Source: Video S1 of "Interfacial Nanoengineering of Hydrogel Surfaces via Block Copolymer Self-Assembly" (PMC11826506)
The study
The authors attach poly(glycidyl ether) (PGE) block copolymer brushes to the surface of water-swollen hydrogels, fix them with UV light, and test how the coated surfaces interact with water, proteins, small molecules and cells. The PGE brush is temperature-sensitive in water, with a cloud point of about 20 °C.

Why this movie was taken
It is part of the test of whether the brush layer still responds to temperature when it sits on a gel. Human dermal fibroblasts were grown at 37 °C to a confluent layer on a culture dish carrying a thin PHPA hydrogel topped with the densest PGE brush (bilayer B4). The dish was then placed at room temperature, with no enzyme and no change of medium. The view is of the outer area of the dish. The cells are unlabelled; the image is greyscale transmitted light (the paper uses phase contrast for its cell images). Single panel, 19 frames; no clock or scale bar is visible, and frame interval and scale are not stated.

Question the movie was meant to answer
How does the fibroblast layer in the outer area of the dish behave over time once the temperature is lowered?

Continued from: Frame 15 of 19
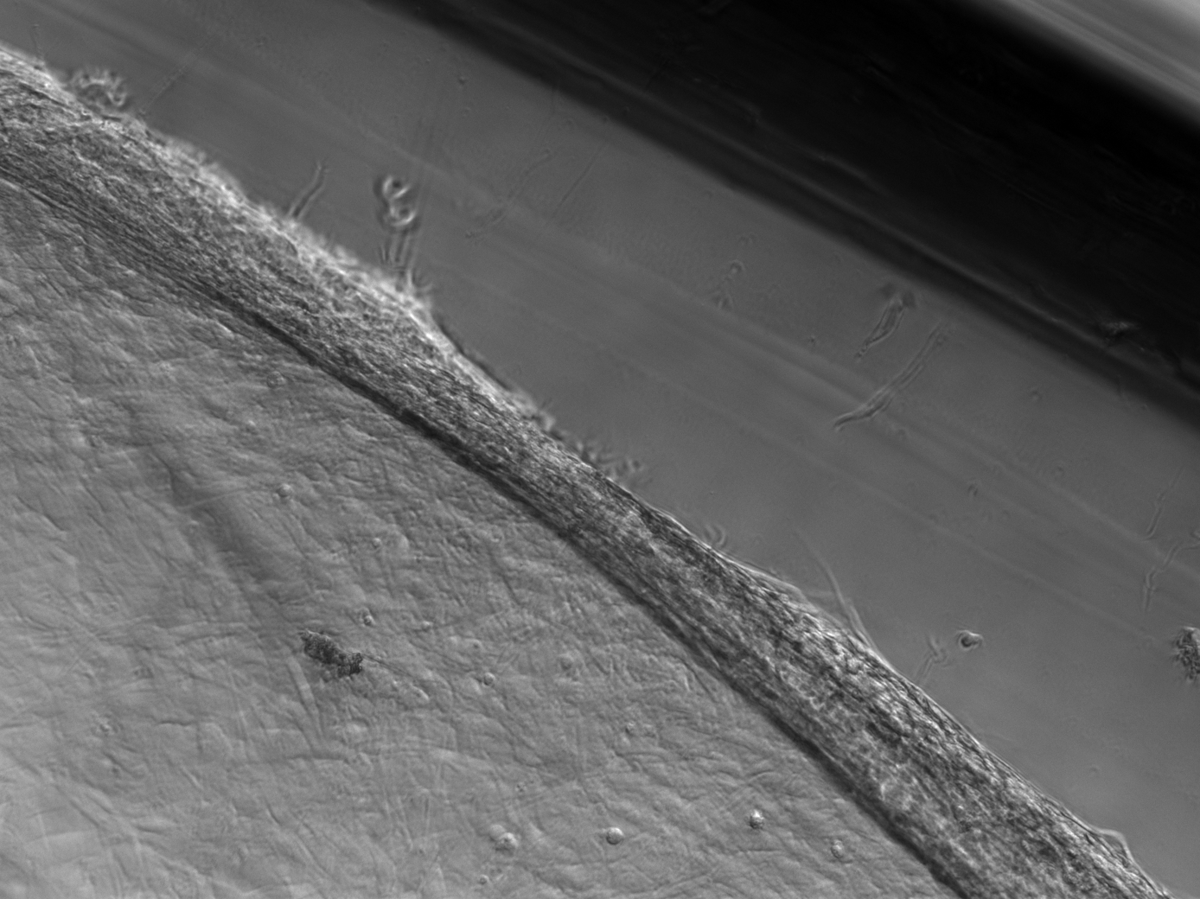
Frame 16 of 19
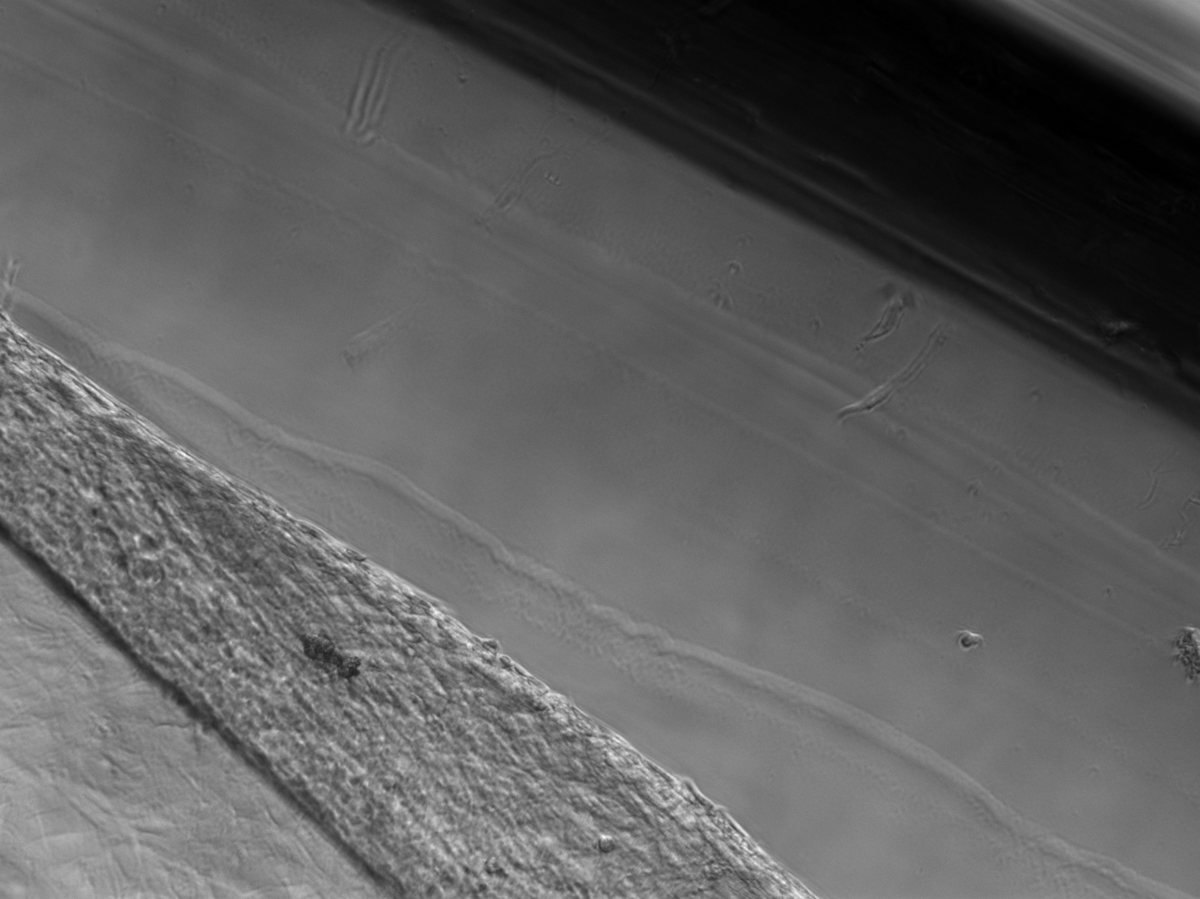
The sheet has peeled abruptly from a wide stretch of gel, by far its largest step if frames are evenly spaced, and appears to be folding back on itself. The stranded cell and residues near the wall hold position, so this is not dish drift. The dense band is much wider, yet the interior debris cluster sits almost unmoved within it and nearby rounded cells have shifted only slightly. The lower layer is therefore probably still anchored beneath a turned-over flap: the outer outline would be the fold at the peeling front, and the dark inner line the flap's leading edge. The flap is roughly 60–70% as wide as the strip vacated since the first frame, as expected for a single turned-over layer that has also shortened.

The new gel is almost free of cells, and the sheet remains untorn, as expected if cell-cell and matrix links outlast substrate adhesion. Contraction acting on attachments weakened by brush hydration, with the rim tethers now gone, could explain the sudden release. The retreat uncovers a faint, wavy-edged line on the gel. The same line shows through the cells from the first frame, in the same place, so it is not left by this peeling. It is probably an edge in the gel or coating, although older matrix beneath the cells cannot be excluded.

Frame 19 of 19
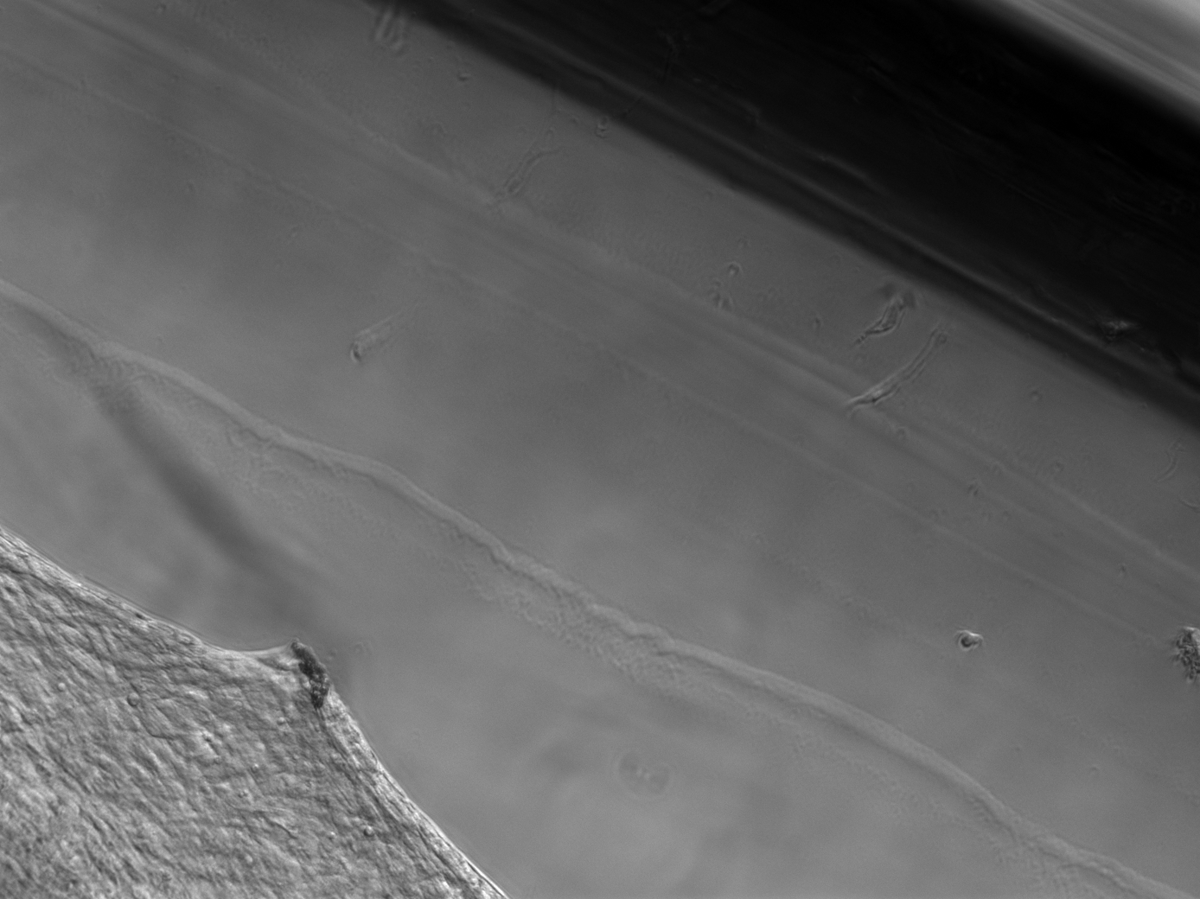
The sheet has peeled across another broad stretch of gel and is now slowing, with its edge caught at a surviving attachment. If frames are evenly spaced, most of the retreat came in one large step, followed by progressively smaller ones. The debris cluster has shifted only slightly and turned by about 20°, yet now sits at the tip of a point in the margin, with the edge bowed inward on both sides. Such arcs are expected where a contractile edge is pinned, so cells or matrix at the debris probably still hold while being pulled round by the sheet. The peeling front reaching this nearly fixed landmark supports the folded-flap reading; the flap's inner edge has left view.

Strands near the wall have shortened further, consistent with recoil of severed tethers. The wavy line and a blurred dark streak leading to the pinned point both stay where they were beneath the cells in the first frame, so they are probably features of the gel or coating rather than material lifted or left by the sheet. The visible sheet remains untorn, so cooling was accompanied by coherent, enzyme-free release, though hydration itself is not shown.

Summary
A confluent fibroblast sheet is held flat by a balance: tension stored in its cells and matrix pulls it inward, substrate adhesion resists, and cell contacts and secreted matrix probably hold it together. Cooling should hydrate the PGE brush and weaken anchorage. The movie has no clock, so times are frame numbers. At frame 1 the sheet already ended in a free, dense margin. Through about frame 10 the rim crept inward while the interior stayed put, compacting the border cells; near a spiky cell cluster the creep was already speeding up from about frame 8. At frames 10–13 a crease formed and advanced over nearly stationary cells, suggesting that a lifted border was folding inward. At frame 14 the whole rim sped up; by frame 15 the crease spanned it, and most strands outside had become short and wavy, as recoiling tethers would. At frame 16 the sheet retreated in its largest step, then slowed by frame 19 with its edge caught at the debris cluster. Sheet tension, local adhesion failure and load transfer through intact links would explain this sequence; neither forces nor brush hydration were measured.

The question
After cooling, the outer fibroblast layer detaches from its rim inward as a connected sheet, without enzyme. It retracts slowly at first (frames 1–10), folds along a spreading crease (10–15), then peels rapidly, leaving gel almost free of cells (16–19). No tear appears in the visible sheet, although a few cells and strands stay behind.

The movie answers the behavioural question clearly, best in frames 7, 13, 15, 16 and 19. It only partly addresses mechanism. Release began at an existing free edge, and in ligament cells on PGE-coated wells such a border forms spontaneously before the cooling step, also on uncoated wells but narrower (PMC8069541). Dense mouse fibroblast sheets can likewise peel from their edges on silicone with no thermal trigger (PMC13274700). No 37 °C or brush-free control is shown. Absolute speed and complete release cannot be judged here, because some sheet remains at frame 19. In the study's other movie, a dense layer's edge advances over motionless cells before a clean edge passes and leaves an empty field; this supports folding followed by full release, if its conditions match.

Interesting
First, slow creep gives way to rapid peeling. Most rim strands were still straight when the rim sped up at frame 14, so tether failure probably did not start the runaway, though it may have fed it. The order is clear; the cause is not. In mouse fibroblast sheets, peeling and shrinkage survive Rho-kinase inhibition and actin drugs (PMC13274700), so stored elastic tension may suffice without ongoing contraction. Cutting tethers by laser, inhibiting myosin with blebbistatin, and timed imaging at 37 °C and room temperature would test this.

Second, the edge is pinned at the debris, which lies at the end of a dark streak. That streak was already there in frame 1 and survives peeling, so it is probably a gel or substrate feature. A coating defect could retain adhesion there. Pinning is fairly certain; the defect is a guess. Mapping brush thickness and staining vinculin would help.

Third, a wavy line runs across the bared gel, roughly parallel to the first rim. It shows faintly through the cells from frame 1 at the same place, so peeling did not create it. It may be the edge of a gel or coating step, or older matrix. The front crosses it between about frames 15 and 16, during the fastest release, so stickier gel outside it is possible but untested. Imaging the dish before seeding, matrix immunostaining and atomic force microscopy could distinguish these.

